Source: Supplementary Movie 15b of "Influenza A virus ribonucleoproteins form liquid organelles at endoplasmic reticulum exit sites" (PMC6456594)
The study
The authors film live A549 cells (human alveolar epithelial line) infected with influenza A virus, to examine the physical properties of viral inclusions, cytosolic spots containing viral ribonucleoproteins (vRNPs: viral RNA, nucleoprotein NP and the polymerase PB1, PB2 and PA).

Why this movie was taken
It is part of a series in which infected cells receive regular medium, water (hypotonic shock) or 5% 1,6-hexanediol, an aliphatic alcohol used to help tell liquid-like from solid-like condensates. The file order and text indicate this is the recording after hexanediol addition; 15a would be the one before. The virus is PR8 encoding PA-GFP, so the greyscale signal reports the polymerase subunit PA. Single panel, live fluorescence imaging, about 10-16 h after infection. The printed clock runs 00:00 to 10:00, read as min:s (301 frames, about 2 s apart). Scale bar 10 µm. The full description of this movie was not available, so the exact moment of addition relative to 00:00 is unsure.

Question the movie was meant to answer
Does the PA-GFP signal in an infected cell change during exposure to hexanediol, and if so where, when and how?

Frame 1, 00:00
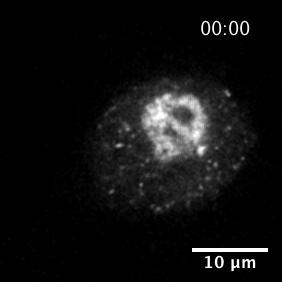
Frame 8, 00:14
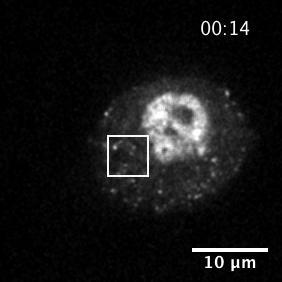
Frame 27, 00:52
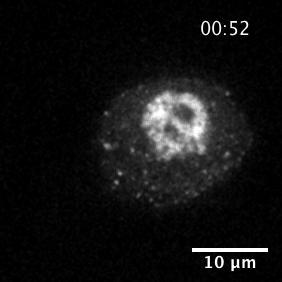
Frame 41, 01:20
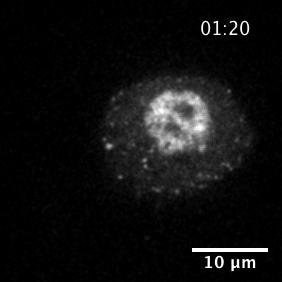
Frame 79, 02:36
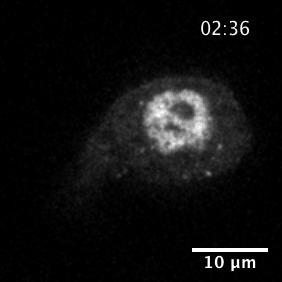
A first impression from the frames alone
A perinuclear PA body fades early, then returns to become the brightest cytoplasmic object while the other clusters are gone. Seen: a body of about 1 µm sits against this corner at 00:00, dims by 00:14 and becomes a dull nuclear stub. It sharpens again from about 07:10, shows a gap from the nucleus by 08:34, and is compact and brighter than the nearby nucleus from 09:24 to 10:00. Most small clusters are lost and do not return. Inference: it may be a hexanediol-resistant assembly, such as vRNPs on clustered Rab11 membranes near the centrosome. It may also be PA condensing anew under alcohol stress, or a nuclear bud pinching off. The earlier notes found little gain in total signal late on, which favours better focus or compaction over growth. A second material state inside one cell would qualify a simple 'inclusions are liquid and dissolve' reading.

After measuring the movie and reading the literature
Viral polymerase spot beside nucleus brightens under hexanediol
In 1 of 1 cell filmed with this fluorescent virus and hexanediol, most flu virus spots vanished while one spot at the edge of the nucleus faded and a spot at the same corner later brightened about fivefold; a similar spot had already risen and faded there before the drug, so neither a drug effect nor real growth is shown.

What cannot be tested comes first: no z-stack, no marker and no second PA-GFP cell in hexanediol. Cause is therefore open, and every statement concerns one body in one cell.

Seen: nearly all small cytoplasmic clusters disappear (44 detectable spots at 00:00, 4 at 10:00). One spot at the lower-right nuclear corner differs. It is bright at 00:00, fades over about two and a half minutes rather than 14 s, cannot be separated from nuclear texture from about 03:00 to 06:00, then rises smoothly to become the brightest cytoplasmic object (contrast 99, next 26).

Two corrections to the first reader. In-plane signal rises about fivefold at a steady width near 0.7 µm, so this is not compaction without gain. And the body does not detach: it stays 31-32 pixels from the nuclear centroid while the nuclear edge recedes. A nuclear bud is unlikely.

Before drug, in movie 15a, a spot at the same nuclear offset already swings from 67 to 37 to 95 to 30. A bright, fluctuating body at this site thus does not need hexanediol, and persistence of a pre-existing body is the simplest reading. Why it brightens is unsettled. Movement relative to the imaged plane (about 42%) fits the pre-drug swings, the steady width, the overlap of half to two thirds of the early loss with cell reshaping, and the fading of an opposite spot. But the tests for tilt did not support it: the anticorrelation with that spot vanishes after detrending, edge widths do not change, no lasting gain of spots appears on the body's side, and late nuclear texture is very stable. Real growth or re-condensation (about 37%) fits these better, along with the roughly 8% nuclear shrinkage, but lacks a repeat: 0 of 1 other hexanediol movie (12b), and as expected 0 of 2 control or shock movies (13b, 14b).

The source paper says that inclusions dissolve at different times, that a small percentage resist, and that prolonged hexanediol gives aberrant structures. Figure 3b ends at 08:34 with its box on the other side; a small dot at the nuclear outline is unmarked. Supplementary Figure 2 covers hypotonic shock only. The nearest paper I opened reports host condensates reaggregating after 10-30 min of hexanediol with a smaller nucleus; juxtanuclear vRNP-Rab11 accumulations are also known. What is left as new is one viral polymerase body at a fixed perinuclear site brightening while the others dissolve. Its identity as vRNPs on clustered Rab11 membranes is untested.

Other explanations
- Real in-plane growth or re-condensation under continued hexanediol (about 37%; n = 1). For: about 5-fold monotonic gain over 4 min, tilt tests neutral or negative, nuclear section shrinking about 8% and nucleolus about 9%, published reaggregation at 10-30 min of hexanediol with a smaller nucleus. Against: 0 of 1 repeat in 12b, no other late body in this cell, a spot of DoG 95 at this site without drug, no z data.
- Same body really shrinks and regrows (about 13%). For: one tracked position. Against: signal is lost in nuclear texture for about 3 min, so shrinkage and defocus look alike.
- Nuclear bud or bleb (about 6%). For: it emerges from a stub continuous with the nucleus. Against: constant 31-32 px distance, peak 216 against nuclear mean 139, discrete spot before drug. No lamin marker.
- Display, bleaching, splice or saturation artefact (about 2%). Against: nuclear mean falls 168 to 139 while the body rises, no jump, peak below 255.

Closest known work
- PMC8369800 (opened at passages), nearest: 1.5% hexanediol reduces puncta at 2-5 min, reaggregation at 10-30 min with a smaller nucleus. Same: loss then reappearance. Differs: host nuclear proteins, many puncta, stem cells, no virus.
- PMC6456594 (source, opened): resistant minority of inclusions. Differs: no fade-and-return of one perinuclear body.
- PMC10154025 (opened at passages): nucleozin-hardened influenza inclusions resist hexanediol, native ones dissolve. Differs: drug-induced, fixed-cell scoring.
- PMC4648529 (opened at passages): virus genome with Rab11a in a juxtanuclear pericentrosomal compartment. Differs: no hexanediol.
- PMC10607852 (opened at passages): single-plane and volumetric readings of influenza inclusions can disagree.
- PMC7898662 (abstract only): hexanediol condenses chromatin.
Left as new: one viral PA body at a fixed perinuclear site that brightens while the rest dissolve, seen in one cell.

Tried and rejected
- Compaction: rejected, constant width with rising signal.
- Bud moving away: not supported.
- Abrupt late refocus: not supported (texture index 0.06-0.07, correlations 0.98-0.99).
- Slow tilt: four checks. Detrended anticorrelation with the opposite spot absent, local edge widths unchanged, no lasting spot gain on the body's side, no return to the starting nuclear pattern. None supports tilt; none excludes a small shift.
- Stepwise fusion: no clear steps, no visible arrivals.
- Repeats: none by eye in 12b, 13b, 14b. A crude perinuclear spot index shows no late rise in 13b or 14b; in 12b it falls with the cell, with a final uptick (0.19 to 0.37) when nuclear signal is about a third, which I do not trust.
- A check returned nothing and was rerun smaller.
- My first draft said most of the early loss fell in the shape-change window; corrected to half to two thirds.

